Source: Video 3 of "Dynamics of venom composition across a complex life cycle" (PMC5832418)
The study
The authors measure toxin expression in eggs, larvae and polyps of Nematostella, test purified toxins on animals, and put different life stages together with potential predators and prey to observe how they interact.

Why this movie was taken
It is one of the behavioural observations. Larvae of the killifish Fundulus heteroclitus, used soon after hatching, share a dish with a Nematostella egg package, which is a gelatinous mass holding many eggs, each about 0.25 mm across. The methods describe wells of a 24-well plate with five fish larvae and several egg packages, in 15 ‰ artificial sea water at low salinity. The text also cites this movie for eggs separated mechanically from the jelly; the caption names only the egg package, so whether loose eggs are also part of the test is unsure. Single view; no fluorescent marker is described, so colours are not a readout. Frame interval, playback speed and scale are not given; many frames in the file are repeats.

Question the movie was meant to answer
How do Fundulus larvae behave around a Nematostella egg package, and what do they do if they come into contact with it?

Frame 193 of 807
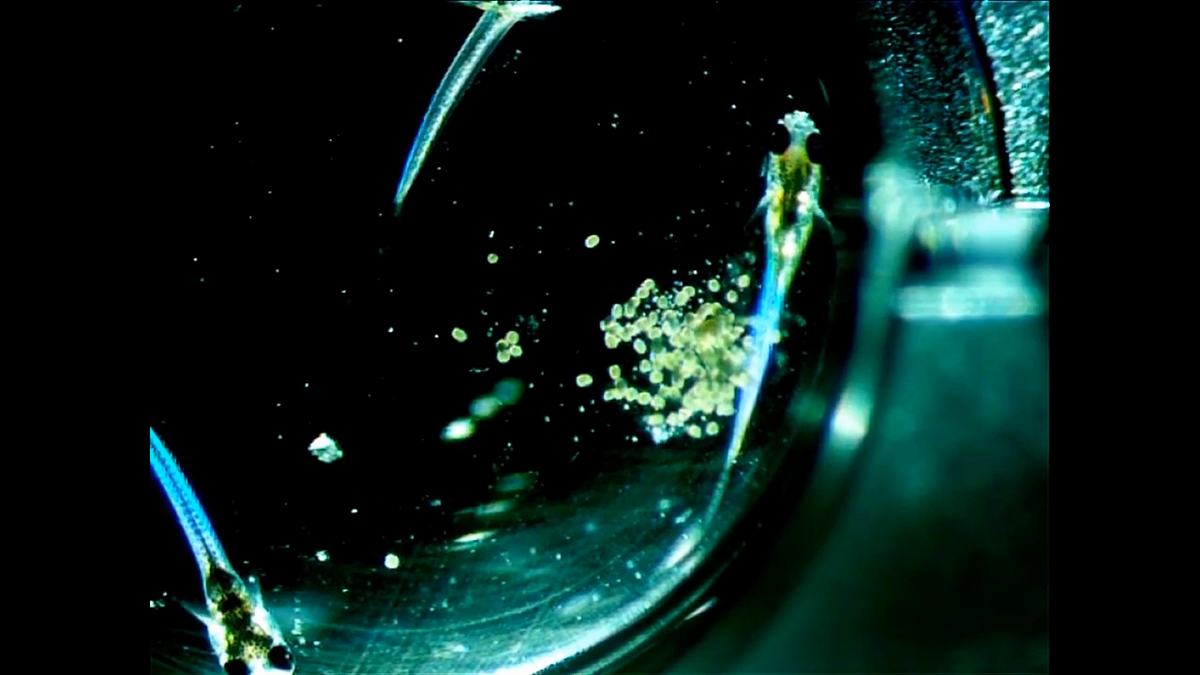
Two animals' early stages meet here: newly hatched killifish, which hunt by sight, and anemone eggs that cannot flee. A Nematostella female sheds her eggs in clear jelly, which also carries nematosomes, small free bodies whose stinging cells can immobilise brine shrimp (PMC4877951). Other work reports that some toxins are also deposited in the egg by the mother (PMC9842752), so the clutch may have a chemical defence as well as jelly and stinging cells. The authors' on-screen caption for this scene says that a larva touches the package and escapes; what the contact looks like, and what sets off the escape, is for the frames to show.

The package is a mound of dozens of opaque, yolky eggs, their spacing probably set by the transparent jelly. Fine particles among them could be nematosomes or debris. A few eggs lie singly or in a small group nearby, either detached or in jelly too clear to see. Each egg is about a quarter as wide as the nearest fish's head and a third as wide as its snout, so a single egg could plausibly be taken.

Three fish are at least partly in view. The nearest has large dark eyes and spread pectoral fins; its tail overlaps the package edge but its head points away, so this is proximity, not evident feeding. Touch cannot be confirmed from a single view. The others are farther off, and none has its mouth at the eggs.

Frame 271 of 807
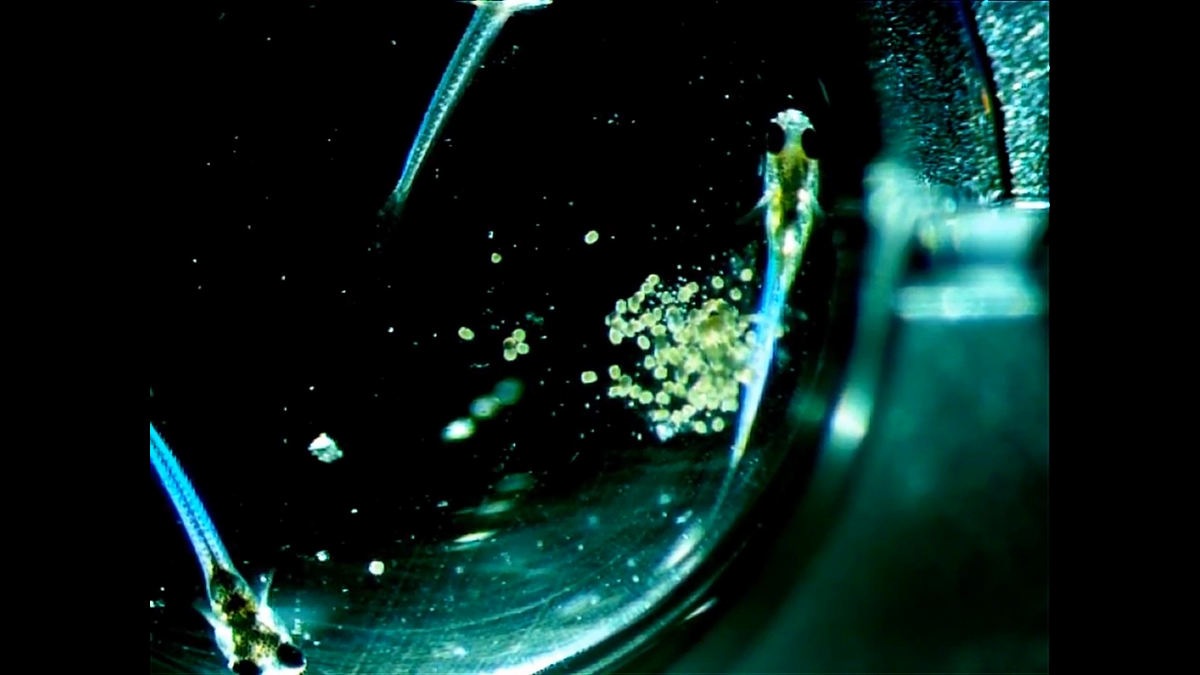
The killifish are hovering rather than hunting, so the clutch has not yet been tested as food. The nearest larva keeps its place with its tail over the package edge and sweeps a pectoral fin out and back. Such strokes probably serve to hold position and, in young fish, also to stir water over the skin, where much of their oxygen enters. The larva's mouth still points away from the eggs, and it makes no fast escape bend. If its tail is touching the jelly, that contact has provoked no visible reaction, but touch remains unproven.

The package shifts slightly as a unit, keeping its egg arrangement, as expected if jelly binds it. The nearby small group moves much the same way, so shared jelly or a common current could explain it. A pale body farther off, possibly a loose egg, drifts steadily the opposite way, suggesting gentle water circulation, perhaps driven partly by the fish. No egg is seen being taken.

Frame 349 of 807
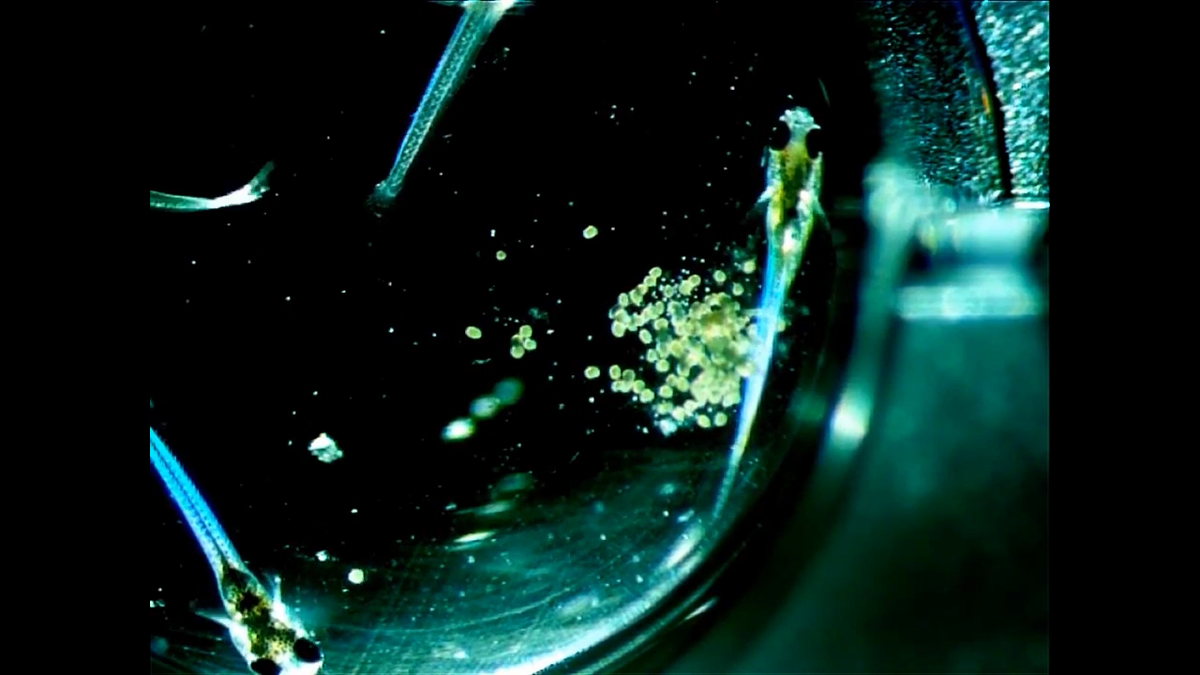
A fourth killifish larva is now active, but nothing suggests the clutch has drawn it in. Only its curved tail comes into view, late in the interval and far from the eggs, with its head out of sight. The bend fits a turn or swimming stroke powered by the trunk muscles on one side, but one glimpse cannot separate routine swimming from a startle, and any trigger is unseen.

The other three larvae still hover. The one beside the package holds its place, mouth away from the eggs, still with no recoil despite its long overlap with the clutch. This weakly suggests that mere closeness does not repel it, though a fish that has not touched the jelly would behave the same way. The larva farthest from the clutch edges forward and swings its head slightly, probably by fin strokes, without approaching.

The package and small egg group again shift slightly without losing their arrangement, while the possible loose egg keeps drifting. No egg has been mouthed.

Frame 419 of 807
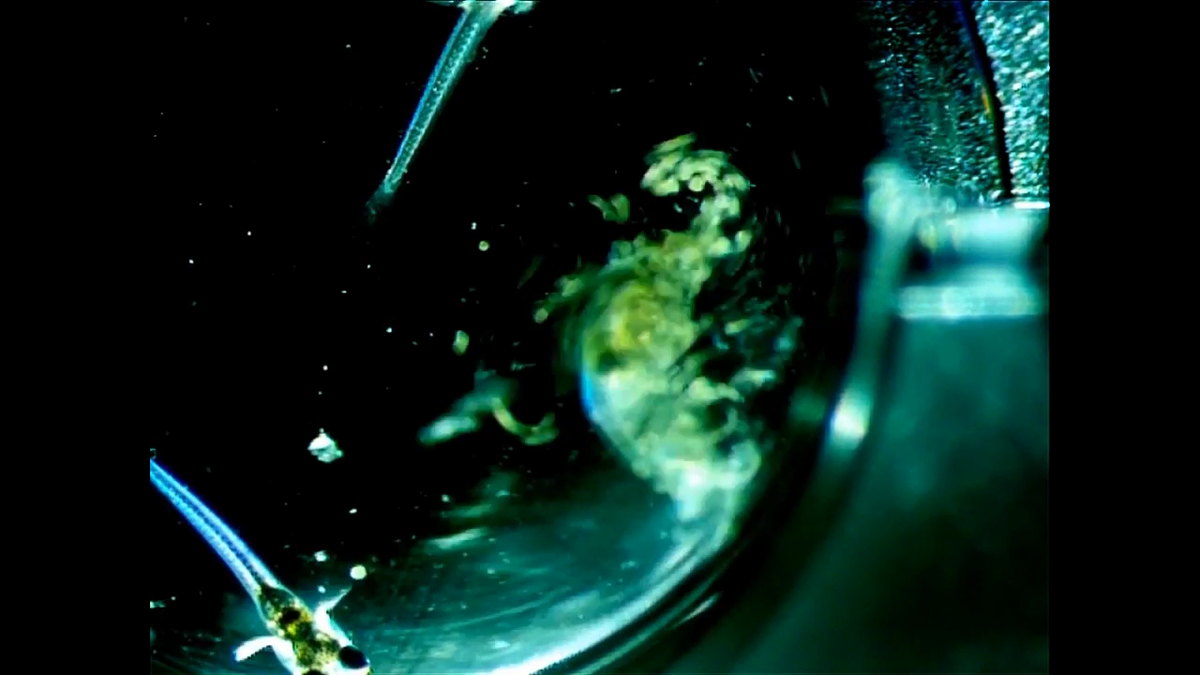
The nearest killifish abruptly stops hovering, bends double and drives itself into the egg package. It first holds place with pectoral strokes and briefly draws both fins in. Then its trunk muscles contract along the clutch side, curling the body into a C with the tail wrapped round the far edge of the eggs. The head is still clear of the eggs at full bend. The counter-stroke then carries head and trunk into the mass, and by the current frame a blurred, curved body lies among swirling eggs.

The order helps: the turn begins while only the tail overlaps the clutch, so touch or a sting there is a plausible trigger, and the authors' caption speaks of touch. A visual or spontaneous start cannot be excluded, and stinging-cell discharge is not visible. Both pectoral fins stand out during the bend. In larval zebrafish, Mauthner-driven short-latency escapes keep the fins folded, whereas slower startles open them (PMC3281131), so this may be the slower kind, if the rule holds in killifish.

The bend takes the fish through the eggs, so the clutch is not simply avoided. Jelly and water are dragged along, and the small outlying group is swept up too. The mouth cannot be resolved once it is inside. The other two visible larvae show no comparable burst.

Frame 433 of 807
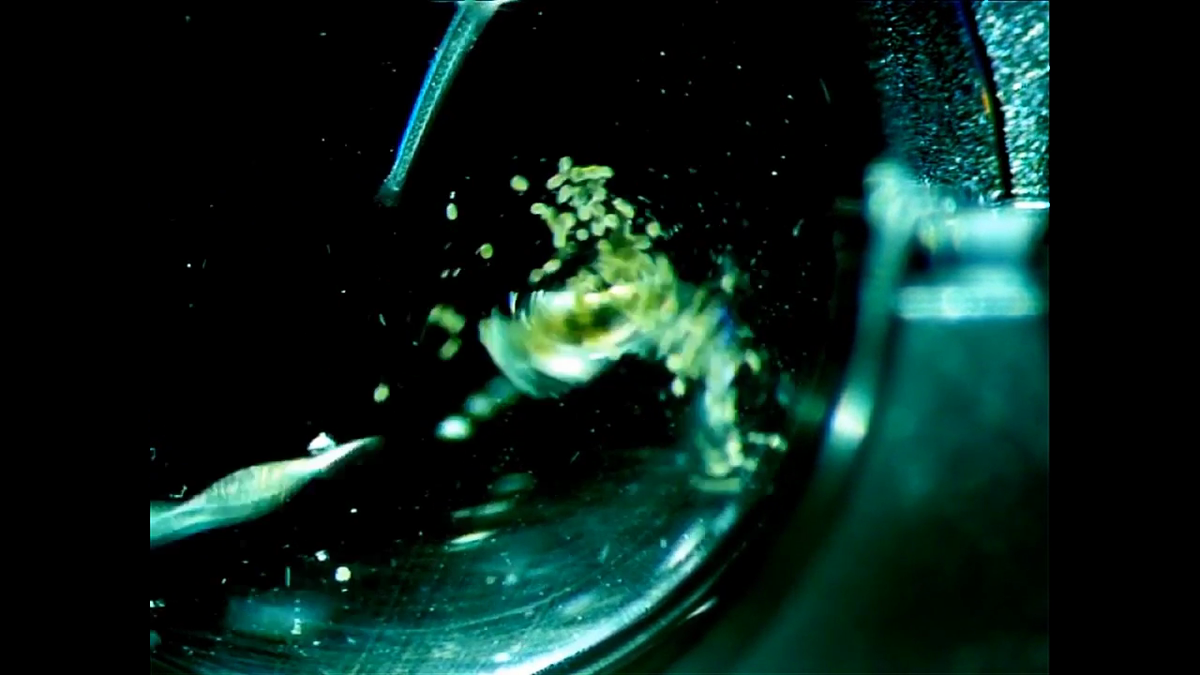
The nearest killifish has not escaped in one clean burst: it stays among the eggs and makes a second violent movement, as if struggling against the clutch. After the first burst it briefly slows, and its head, eyes and strongly bent tail become clear. Eggs follow the trunk and tail as strands while others stretch away beside it, so jelly is probably clinging to its skin. This strengthens the case for contact. The head then blurs again as the trunk muscles drive a new sweep. Stings could provoke this, but entanglement alone could too.

Eggs touch or overlap the snout during the pause, and a few lie apart from it after the sweep. No bite, swallow or rejection from the mouth can be seen.

A second larva, hovering until now, abruptly reverses and heads out of view, its tail toward the clutch. It probably reacted to the sight or water disturbance of its neighbour, since it was well clear of the visible eggs. The third larva stays put.

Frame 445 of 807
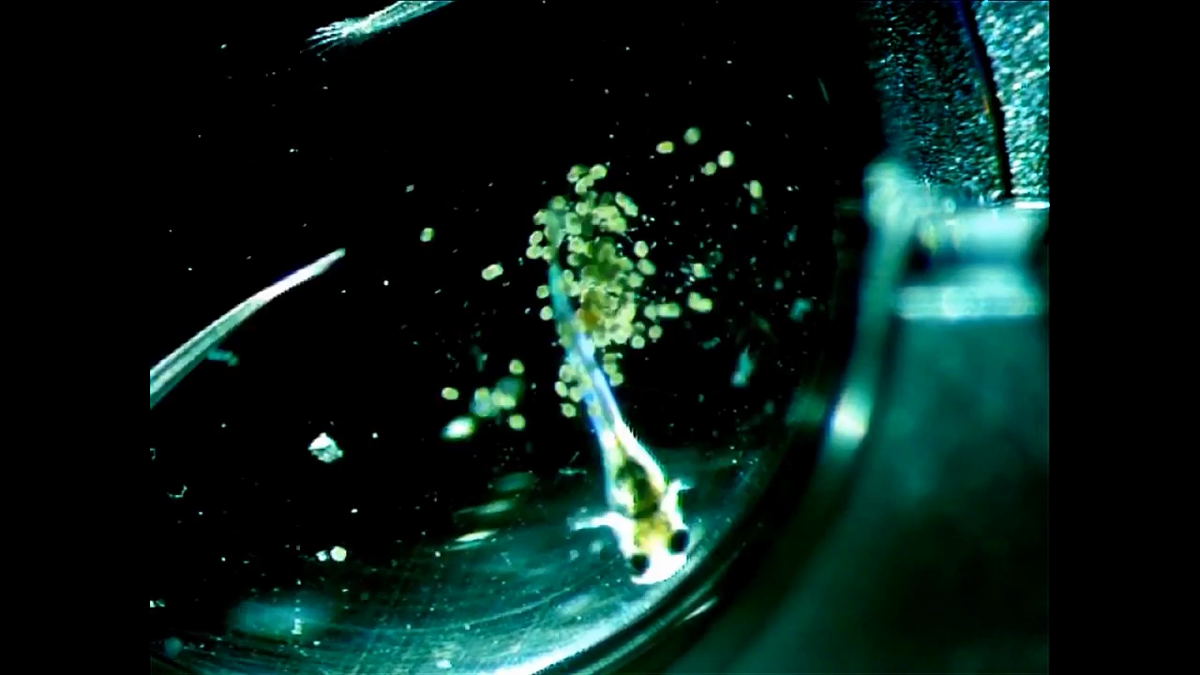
The killifish pauses within the clutch, then frees its head and front body with a fast turn. Through most of the interval it lies nearly still, fins close to its sides and tail bent, while eggs bunch along its trunk and tail, probably held by stretched jelly. The pause could be recovery between bursts, and does not fit nonstop struggling. It then swings its head toward the dish wall, straightens its trunk and spreads its pectoral fins, probably to brake and steady itself.

Only its tail still overlaps the eggs, which have drawn back into a denser mass, as elastic jelly would allow, though several are scattered around it. Its muscles clearly still work, so any sting has not visibly paralysed it; stinging itself remains unproven. No egg is seen in or leaving its mouth.

The larva that turned away keeps bending its tail, and the previously steady one now shifts mostly out of view. Both may be responding to the disturbance, or simply swimming.

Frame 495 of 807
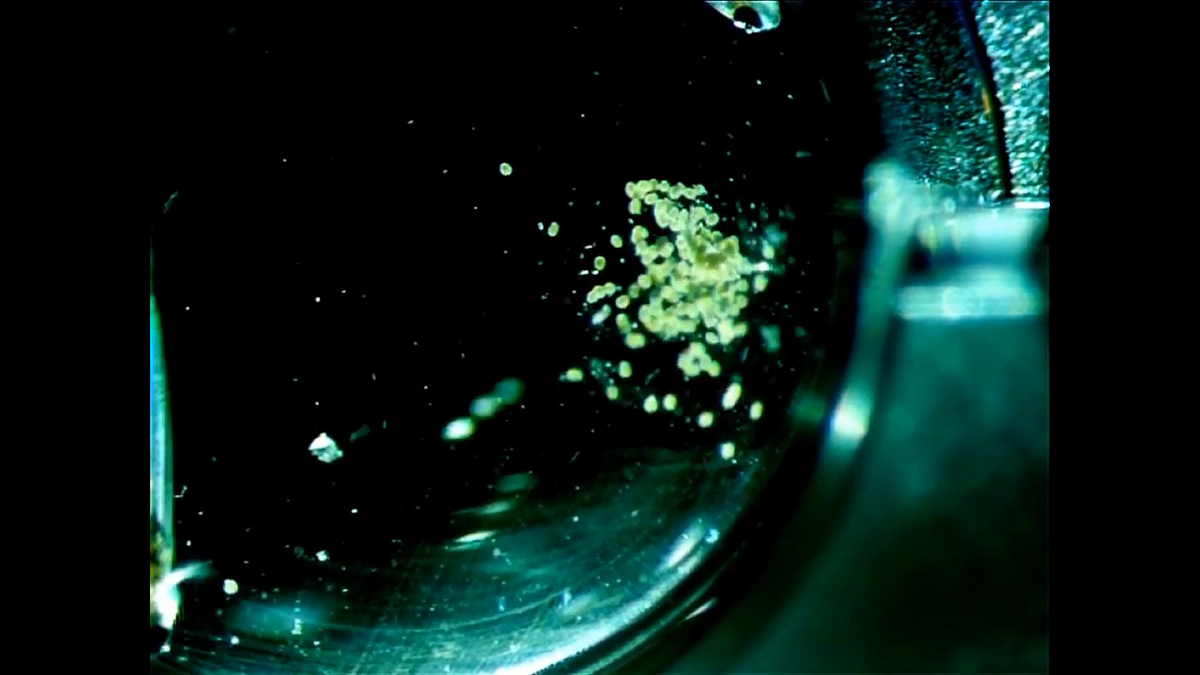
The killifish needs several separate efforts to tear free of the clutch, and leaves with no visible sign of feeding. Facing the dish wall, it beats its tail and spins the eggs around it, then rests with a strand of eggs clinging to the tail tip. It next swings its whole body round, pulling the tail out of the main mass with a few eggs still at its tip, and pauses again. A second violent sweep drags those eggs in curved trails, but returns the tail tip to the edge of the mass, where a knot of eggs still sits on it. It rests once more with fins spread, and is then gone, too quickly to follow. This stop-start effort fits sticky jelly resisting the trunk muscles, though irritation from stings could add to it.

Its muscles still work, so any toxin has not visibly disabled it. Most eggs regroup, probably drawn together by remaining jelly, while a trail of stragglers lies where the fish had been. A larva later appears at the far edge of view, but whether it is the same individual is uncertain. Another keeps its head in view well away from the eggs; neither approaches.

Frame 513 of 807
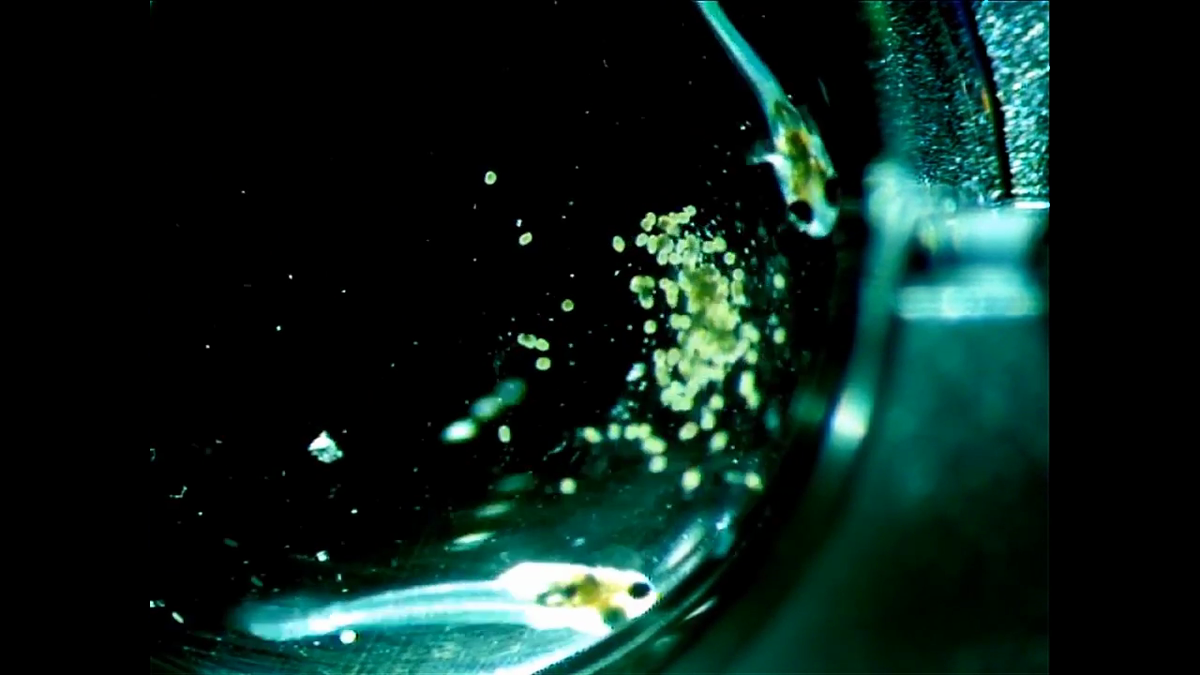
Two killifish now come nearer the clutch, but neither feeds. The larva at the far edge holds still with a pectoral fin extended, then bends its body tightly, sweeps round along the dish wall and stops, trunk nearly straight, with its head toward the wall beyond the scattered eggs. This looks like a turn powered by one-sided trunk contraction followed by a glide. If it is the fish that tore free, its swimming is unimpaired, and no strand of eggs now trails from its tail, but its identity remains unproven.

During that turn the second larva darts in beside the clutch, then creeps forward, apparently by fin strokes. Its snout points along the wall rather than into the eggs, and it does not lunge or recoil.

The eggs spread and several separate further from the mass, although no fish visibly touches it. Wakes from swimming probably move them, and the earlier struggle may have weakened the jelly that binds them.

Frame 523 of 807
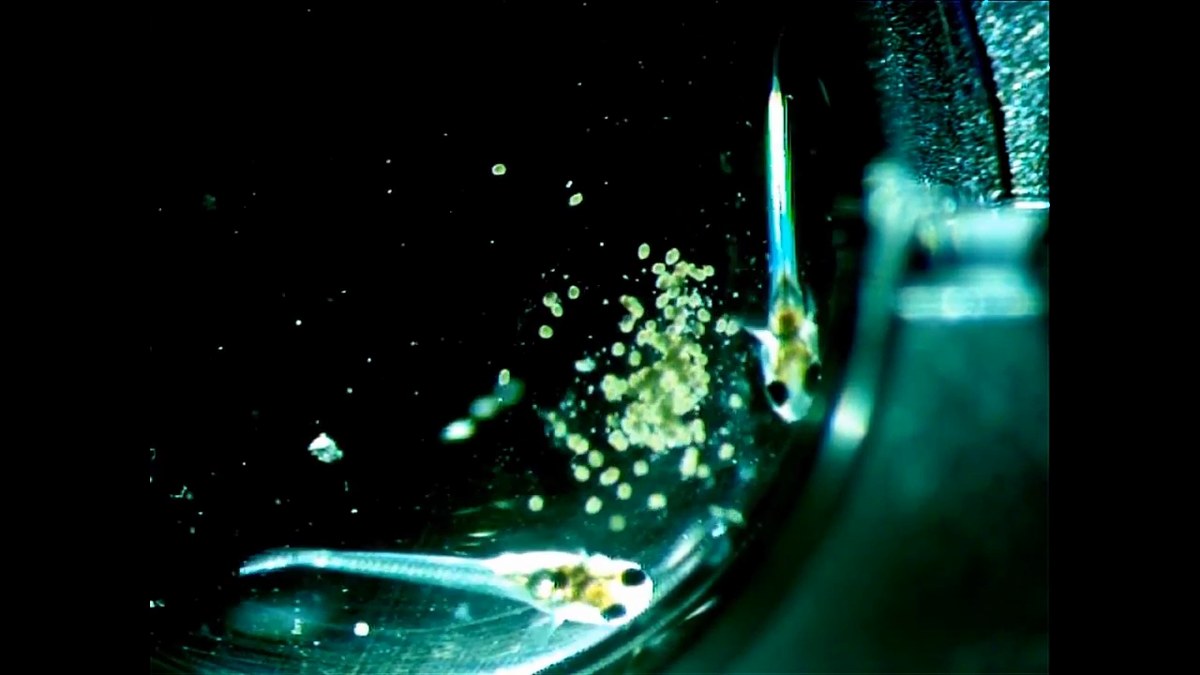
A killifish passes right alongside the clutch without treating it as food. The larva that had crept in beside the eggs jumps forward through the gap between clutch and wall, fins close to its body and trunk straight, then slows almost to a stop and spreads a pectoral fin. This fits a short swimming burst followed by a glide and fin braking. The fin tip comes close to a pair of outlying eggs and may touch them, but the larva does not recoil, and its snout still points along the wall. It shows neither attraction nor clear avoidance.

The near eggs shift away from the fish and along its path, while stragglers on the far side move the opposite way, as in a small eddy. The mass also changes shape, supporting the idea that its jelly is now loose.

The other larva stays by the wall, swinging its tail over and opening a fin, probably to steady itself. A third tail only briefly enters view, far from the eggs.

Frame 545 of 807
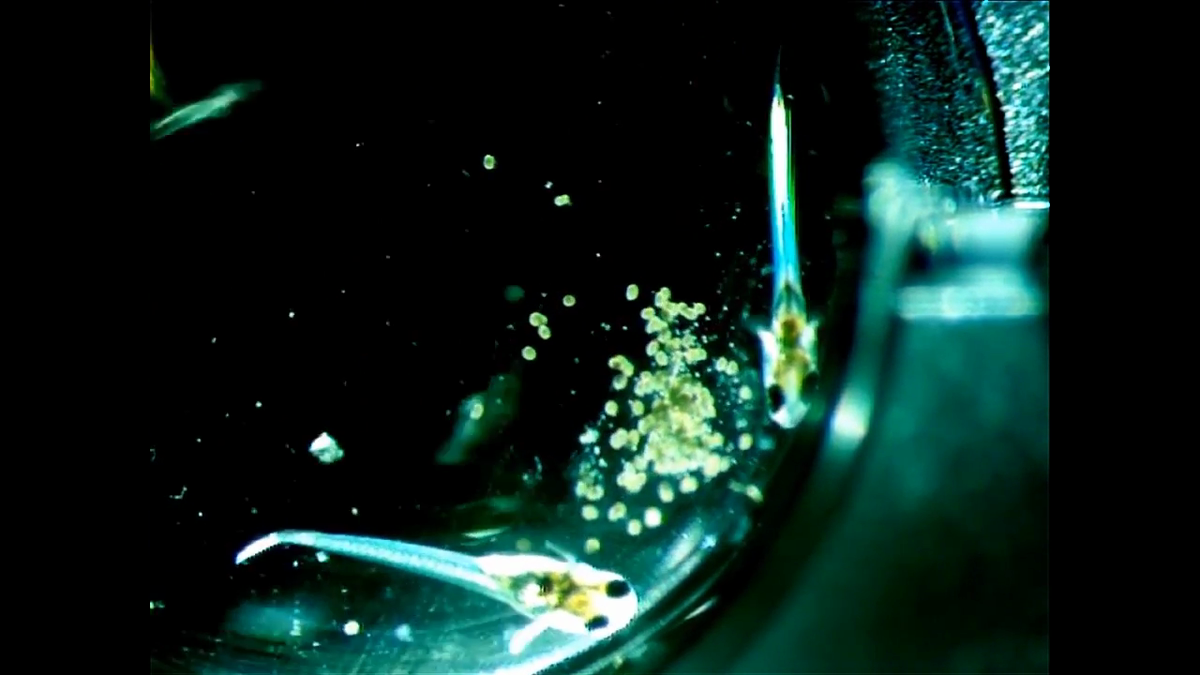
Two killifish now idle on either side of the clutch, and neither treats nearby eggs as food or as a threat. The larva between clutch and wall keeps its trunk straight while the pectoral fin on the egg side opens and folds repeatedly, reaching close to outlying eggs. Touch cannot be proven, but no recoil follows. The other larva also works its fins, curls its tail tip and slips slightly backward. Some eggs drift to within about a head length of it, yet it does not turn, lunge or snap. The backward slip could be fin sculling or current rather than avoidance.

The egg mass slides along the wall-side fish, fastest at first and then slowing. This fits water momentum from the earlier dart dying away, with fin strokes perhaps adding a little flow. Most eggs keep their relative spacing as they move, so some jelly probably still binds them; my earlier suggestion that it had loosened may apply mainly to the fringe.

Part of a third fish appears far off, without approaching.

